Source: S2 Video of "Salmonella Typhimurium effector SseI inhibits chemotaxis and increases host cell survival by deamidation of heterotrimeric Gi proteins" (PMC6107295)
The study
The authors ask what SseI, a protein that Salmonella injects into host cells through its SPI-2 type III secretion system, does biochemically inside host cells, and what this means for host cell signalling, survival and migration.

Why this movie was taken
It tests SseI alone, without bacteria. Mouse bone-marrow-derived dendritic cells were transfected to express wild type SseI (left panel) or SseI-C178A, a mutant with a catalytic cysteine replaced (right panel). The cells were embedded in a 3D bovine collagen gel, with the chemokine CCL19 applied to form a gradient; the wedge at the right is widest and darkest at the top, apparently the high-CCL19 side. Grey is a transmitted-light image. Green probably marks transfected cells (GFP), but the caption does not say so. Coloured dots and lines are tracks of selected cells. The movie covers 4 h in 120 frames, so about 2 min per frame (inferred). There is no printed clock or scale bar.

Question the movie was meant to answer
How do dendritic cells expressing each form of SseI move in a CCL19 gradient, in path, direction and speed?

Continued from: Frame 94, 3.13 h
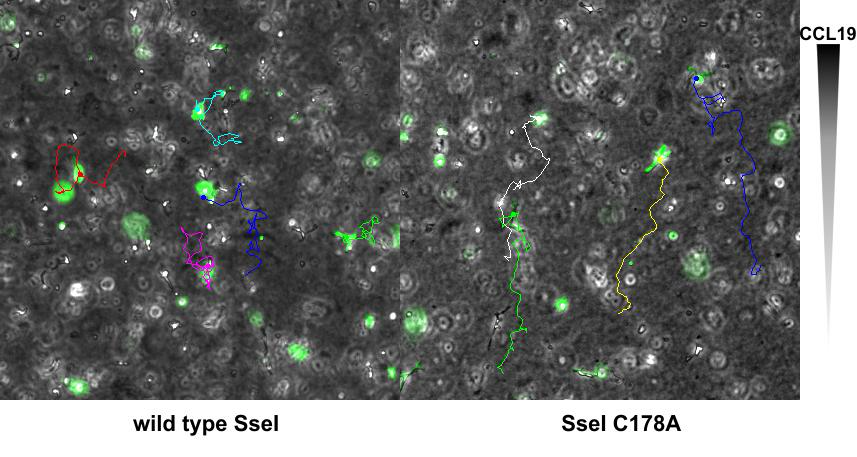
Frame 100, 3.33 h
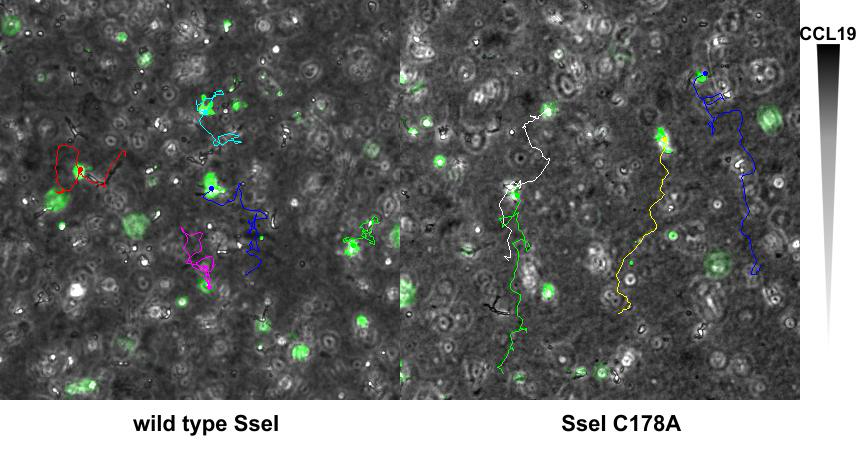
All four tracked C178A cells now gain ground toward CCL19, the shared direction last seen at 2.49 h, so their steering has lapses but does not decay. One of the two clearest steps comes from the cell that had slipped back earlier: its slender up-gradient front appears first, then the body follows within minutes, as expected if rear contraction completes the move. Another shortens, then re-extends along the gradient and advances as far. The leader and the fourth gain less. An untracked mutant broadens into a crescent, then rounds up, shifting sideways and slightly up-gradient.

Wild type SseI cells show no such agreement. The rounded cell drops clearly down-gradient, about as far as the best mutants climb. The many-fingered cell gathers its body down-gradient, so its renewed branching again gives no up-gradient run. The joined outline of the former oval and its neighbour elongates along the gradient and steps up slightly; the former split-front cell mainly spreads lobes. The once wrong-way cell becomes compact and stalls as its neighbour drifts down-gradient, which weakly supports contact, rather than CCR7, behind its earlier rise.

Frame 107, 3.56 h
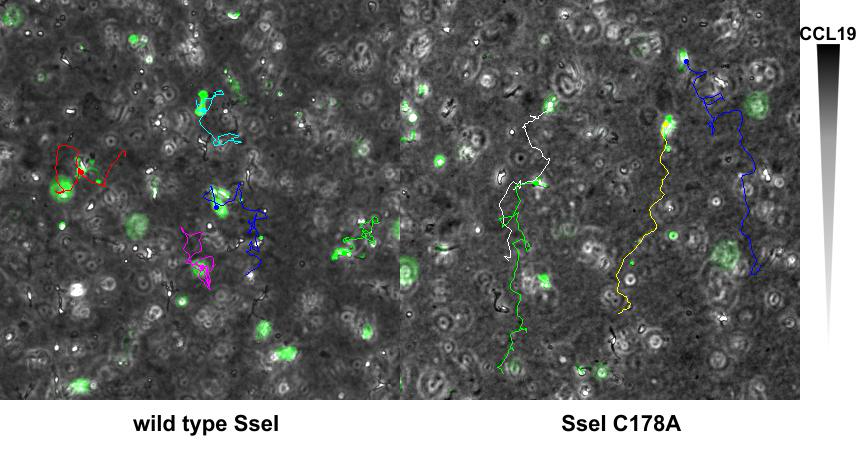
The C178A cells still place their fronts mainly on the CCL19 side. The leader takes the largest step, moving obliquely up-gradient to a new high point, so it is now well clear of the zone where it once patrolled. A second mutant advances with a compact body, and its stretched tail comes away as a small fragment that stays in the gel, the second this cell has shed. A third edges up only slightly. The cell that last followed its slender up-gradient front now turns mostly across the gradient, with a modest net gain.

Wild type SseI cells remain divided. The joined outline comes apart: the former oval rounds up and moves down-gradient, while its spiky neighbour stays where it was. The oval's departure is thus a real step away from CCL19, not a cell reshaping around a misplaced front. The many-fingered cell stretches sideways and slightly away from CCL19. The former split-front cell gathers its lobes into a short axis with a knob toward the source, but barely travels. The rounded cell climbs back over most of the ground it lost. The once wrong-way cell keeps its body in place but sends a thin, curved process to one side, while an unlabelled cell slips past it and up-gradient. Protrusion and contraction persist; agreement with CCL19 does not.

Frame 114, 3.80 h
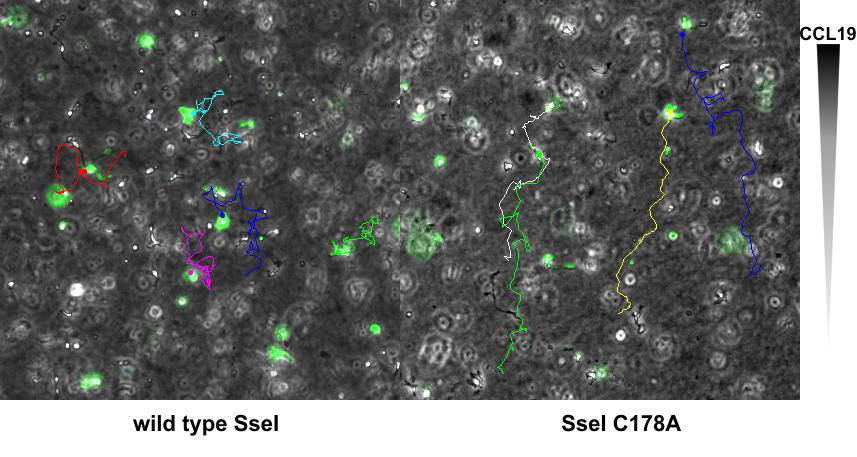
Most C178A cells are still climbing toward CCL19, so CCR7 probably keeps selecting their fronts. The leader follows its up-gradient end to a new high point. The cell that had turned sideways bends up-gradient along nearly the same path another mutant took earlier, perhaps a shared permissive route through the collagen. A third edges upward and becomes spiky, while the fragment it shed stays behind. The fourth nearly stalls.

Wild type SseI cells remodel without that agreement. The former oval pulls farther down-gradient from the neighbour it had overlapped, trailing a link to it before rounding up. The former split-front cell replaces its axis with several competing lobes and shifts sideways and away from CCL19. The many-fingered cell extends a thin process down-gradient and withdraws it within minutes, barely travelling. The rounded cell slips sideways. The once wrong-way cell lengthens its side process, then shifts its body into it, across the gradient. The unlabelled cell that passed it keeps climbing, so CCL19 can still be read at this spot, and the sideways move is probably this cell's own failure to follow it.

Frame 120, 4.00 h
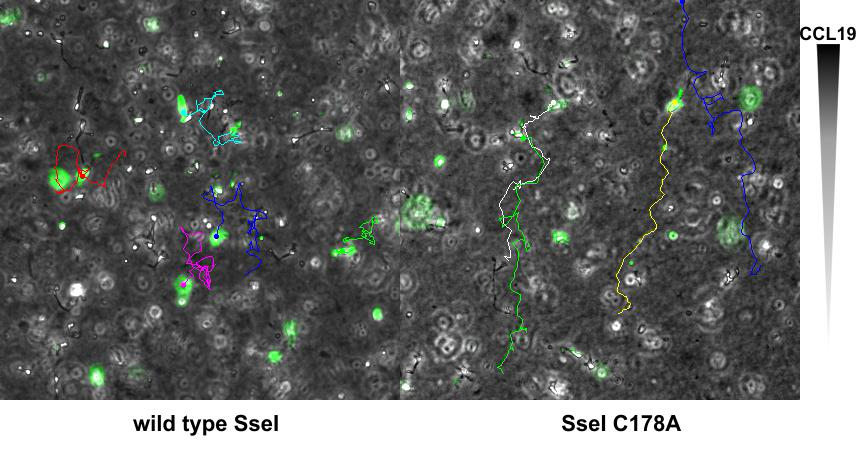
The C178A cells end the movie still reading the gradient. The leader climbs toward CCL19 until it leaves the field, and another mutant turns its spiky outline into one up-gradient axis and advances. A third keeps following a predecessor's route: it probes sideways, then bends its front up-gradient, which strengthens the idea of a permissive path through the collagen. The fourth barely travels but sends out a thin process toward the source.

The wild type SseI cells keep remodelling without agreement. The former oval moves farther from CCL19. The rounded cell drops down-gradient and stretches onto a small stationary labelled body below it. The former split-front cell resolves its competing lobes into one axis along the gradient, while drifting sideways. The once wrong-way cell withdraws from its side excursion, and the many-fingered cell hardly moves.

Over four hours, then, both forms allow protrusion and contraction, but only C178A cells accumulate long up-gradient paths. Unlabelled cells climb in both panels, though more weakly beside the wild type SseI cells, so a readable gradient existed there. This fits wild type SseI using its catalytic cysteine to disrupt CCR7–Gαi steering, although the movie does not show Gαi modification.

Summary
The dendritic cells crawl through collagen by extending actin-rich fronts and probably contracting the rear. CCL19 acting on CCR7 is known to bias where the front forms. Both groups remodel from the start, but their cumulative direction separates early. By 1.04 h the C178A cells have paths rising toward CCL19, while most wild type SseI cells loop, run sideways or move down-gradient. Steering is not all-or-none: at about 1.65–2.05 h two wild type cells climb well, and the leading mutant reverses. Those wild type gains do not last: by the end both cells have given back roughly half of their climb. Mutant cells also stall, but all four rise together at 2.49 and 3.33 h. By 4.00 h the four tracked mutants have climbed roughly two-fifths to two-thirds of the field height, and the leader exits. The five wild type cells end at most about a tenth of the field up-gradient, three slightly below their start. Cells of both groups tear off small rear fragments, so rear detachment is imperfect whatever the form of SseI. Wild type SseI thus leaves protrusion and movement working but weakens lasting orientation.

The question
The movie answers it for the tracked cells. Direction: C178A cells take long, fairly direct paths toward CCL19, with net displacement 0.64–0.88 of path length; wild type SseI cells take convoluted paths (0.07–0.24). Speed: at 10-minute steps the mutants cover about 15–26% of the field height per hour and the wild type cells 10–17%, so speeds overlap and differ far less than straightness. Unlabelled, probably untransfected cells also climb in the wild type panel, so a readable gradient was present; they climb less uniformly than in the mutant panel, so a weaker gradient or unseen low SseI expression may add to the contrast. The result fits a need for Cys178 in disrupting steering. In other work C178A loses SseI function but still binds IQGAP1 (PMC2777311), so that binding alone is unlikely to explain it. In this study's companion movie, Gnai2-null cells given Gαi2 Q205E also wander while those given wild type Gαi2 make longer climbs, which supports, but does not prove, a locked-active Gαi. The result rests on nine selected cells, without a gradient-free control, known expression levels or a measured gradient. Gαi modification cannot be seen.

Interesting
1. One C178A cell retraces another's bent route, including its sideways detour, about 1.5–1.9 h later (3.40–4.00 h), staying within roughly 1% of the field height of it. The leader may have widened a collagen channel or left a cue, or both may use an existing gap. The overlap is clear, the cause is not. Image collagen by reflection before and after passage, and block matrix proteases.

2. The leading C178A cell shuttles at one level (about 1.85–2.92 h), then escapes upward. This could be barrier search, a local gradient plateau or temporary CCR7 desensitisation. I moderately favour a barrier, because the detours cluster in space. Map fibres and labelled CCL19, and test a desensitisation-defective CCR7.

3. Wild type SseI cells sometimes hold a wrong-way axis (0.44–0.84 h) or climb and then fall back (the former oval, 2.05–4.00 h), while an unlabelled cell slips past a stalled one and climbs (3.33–3.80 h). Polarity may persist while its link to CCR7 fails, perhaps depending on SseI dose; Salmonella-infected macrophages also reverse direction more often (PMC2777311). Contact complicates the oval, which overlapped a neighbour from about 2.6 to 3.4 h. The behaviour is clear, the mechanism speculative. Correlate SseI level with track direction, image front-polarity and Gαi-activity reporters, and repeat in uniform CCL19.

